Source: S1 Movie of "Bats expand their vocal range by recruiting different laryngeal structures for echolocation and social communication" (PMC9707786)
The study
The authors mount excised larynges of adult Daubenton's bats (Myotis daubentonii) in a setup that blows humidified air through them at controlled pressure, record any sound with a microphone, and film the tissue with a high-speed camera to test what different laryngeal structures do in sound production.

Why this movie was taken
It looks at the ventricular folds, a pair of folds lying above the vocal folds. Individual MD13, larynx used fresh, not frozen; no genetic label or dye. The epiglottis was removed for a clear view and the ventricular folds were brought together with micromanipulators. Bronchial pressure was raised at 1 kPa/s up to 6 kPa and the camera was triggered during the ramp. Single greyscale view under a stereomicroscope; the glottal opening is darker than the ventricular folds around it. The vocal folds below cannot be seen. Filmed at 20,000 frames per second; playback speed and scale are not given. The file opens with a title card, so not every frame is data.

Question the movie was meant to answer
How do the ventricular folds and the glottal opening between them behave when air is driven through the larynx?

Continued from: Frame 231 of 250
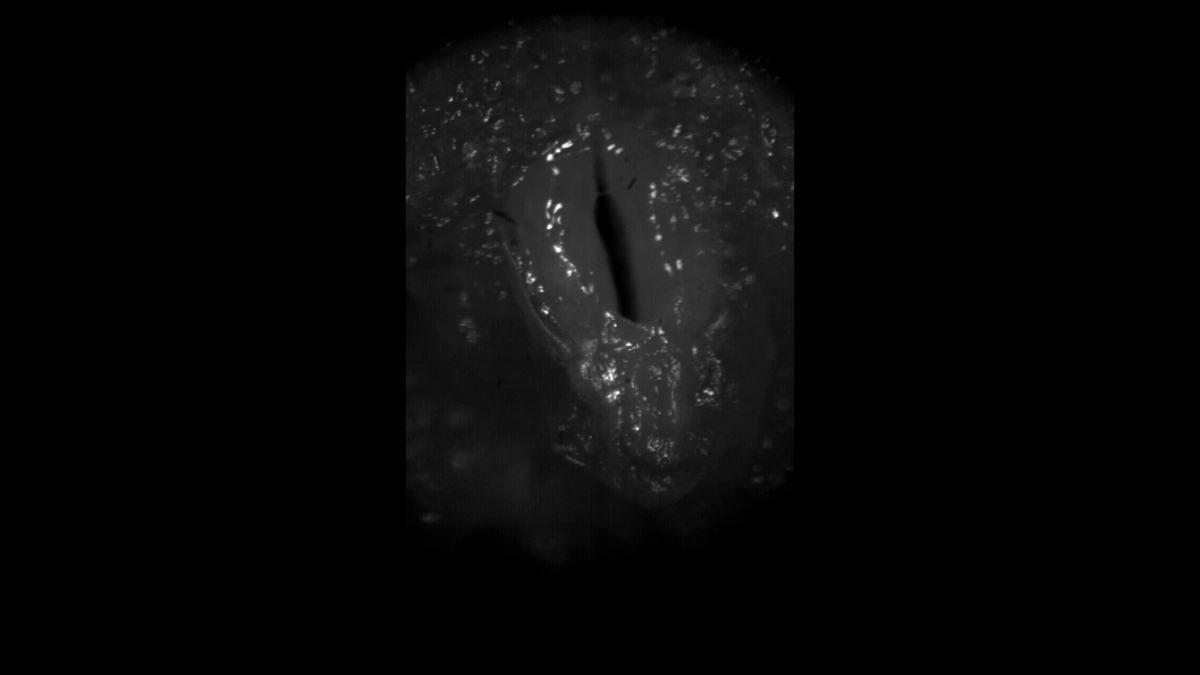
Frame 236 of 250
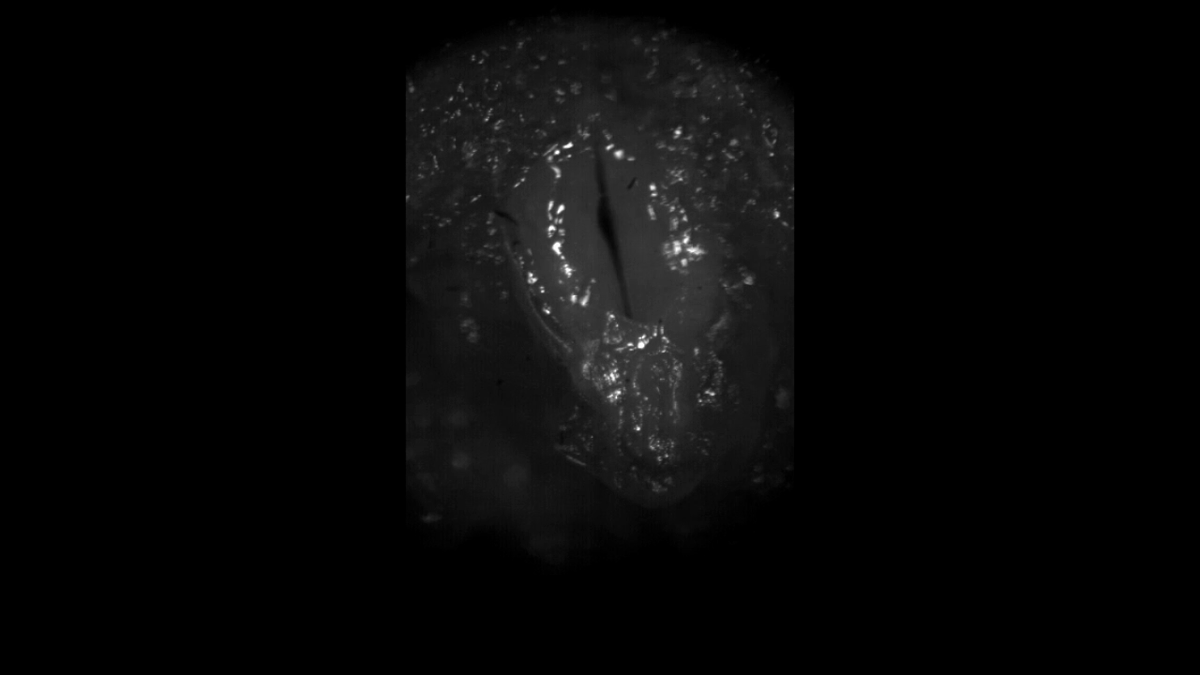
The ventricular folds finish opening, swing shut and begin to part again, so the same vibration continues. The gap is widest one frame into the interval and narrows slightly in the next, then the folds do most of their closing over the following 0.15 ms. The slit greys as it narrows, most clearly along the lower half, again as if deeper tissue approaches the midline first. The upper-middle part then darkens and begins to part above a thin lower line. The timing again fits about 2.1 kHz.

The folds again turn round at different moments: just after the widest opening, one edge is swinging inward while the lower edge of the other is still moving outward. Both then travel inward together. The offset noted at frame 224 therefore recurs, as expected of a stable phase difference between the two folds.

Glints near the lower attachment of one fold brighten before those clustering on the other flank, suggesting that the two fold bodies tilt out of step too, though lighting geometry could do the same.

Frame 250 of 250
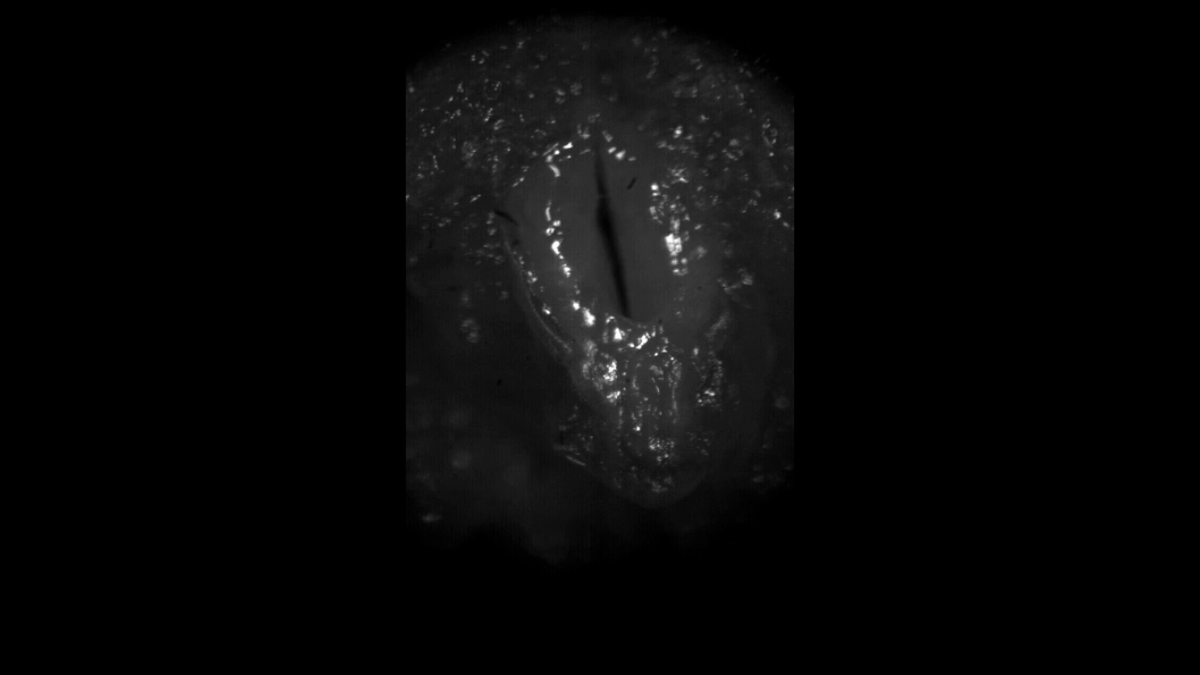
The ventricular folds open twice more, closing fully into a slit in between, and are partway through a second closing swing when the footage ends, so the vibration is still going. The upper-middle edges part above a thin lower gap about one cycle after the frame 236 view. That makes fifteen cycles since frame 125, a period of about 0.48 ms, or 2.1 kHz.

Each time the gap opens from its upper-middle part and becomes more even as the lower half catches up. One edge starts back inward while the lower edge of the other is still moving out. The slit is again greying while visibly wide at the end, and glints near the lower attachment have brightened, fitting tilting fold bodies with deeper tissue leading the closure.

Overall, the folds sustain a passive vibration, probably powered by airflow. The footage covers only about 10 ms, or 10 Pa of the ramp, so onset pressure, the hidden vocal folds' role and the link to sound remain open.

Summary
The ventricular folds act as a pair of soft valves above the vocal folds, held close by micromanipulators while air is driven between them. Frames 27–78 show only a title card, and the folds appear at frame 84. By frames 91–96 they are parting and swinging back repeatedly, and they continue until frame 250. About 21 evenly spaced cycles pass with no growth or decay. The file leaves out every sixth recorded frame, as the doubled steps in the motion and a frame counter in the companion movie show. The true period is therefore about 9.5 recorded frames, or 0.48 ms and 2.1 kHz. The tissue footage spans about 10 ms, during which pressure would rise about 10 Pa, so drive was nearly constant. Opening and closing last about equally long. In each cycle the upper-middle edges part slightly before the lower half, the part next to the glistening mound of tissue. One fold also turns round before the other. Pressure in the airflow probably pushes the folds apart and elastic recoil returns them, with airflow replacing the energy lost in the tissue.

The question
The ventricular folds vibrate steadily when air is driven through the larynx, and the glottal opening between them alternates between a broad gap and a thin slit. Frames 96 and 248 show it open; frames 116, 148 and 180 show it narrow. The movie answers clearly how the folds and opening move: the cycle repeats at about 2.1 kHz, without visible decay. It answers only partly why. Self-sustained, airflow-driven vibration is likely. In the companion movie of the same individual the vocal membranes vibrate at about 24–25 kHz, some twelve times faster, so the ventricular folds are unlikely simply to follow them cycle by cycle; but that is a separate recording, and pulsed flow from below is not excluded here. Full closure is unproven, since a dark or grey line persists and the upper-middle stretch never narrows below about half its widest breadth. Vibration onset, its pressure and any link to sound are not shown.

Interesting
1. The two folds are out of phase: one edge leads the other by about 0.04–0.07 ms, roughly a tenth of a cycle (frames 223–224, 232–233), and in the upper-middle part it travels about twice as far. The lag along the edge, upper-middle before lower half, is smaller, about 0.03 ms overall, and sits mainly on the trailing fold. Uneven tension, thickness or manipulator contact could cause both, and a tilted view of vertical motion could add to the first. I am confident in the lags, not their cause. Repositioning the manipulators and comparing several larynges would test it.

2. The slit greys while still visibly wide late in closing (frames 148, 179, 235), and at the same width its floor is mostly brighter in closing than in opening. Deeper tissue may lead the upper edges, a depth lag of the kind that lets airflow feed energy into vocal folds (PMC9533394). Opening and closing are equally fast, so blur is an unlikely cause, but lighting and surface angle could mimic it. Confidence is moderate. Faster filming of a hemilarynx, with depth-resolved imaging, would test it.

3. Glints on the flanks regroup every cycle, and the kymograph shows them shifting along one flank. The fold bodies therefore probably tilt, so vibrating mass may extend beyond the edges and help set the low rate. Confidence is moderate for tilting and low for its effect on rate. Tracking surface markers in stereo while changing fold tension or adding small masses would test it.

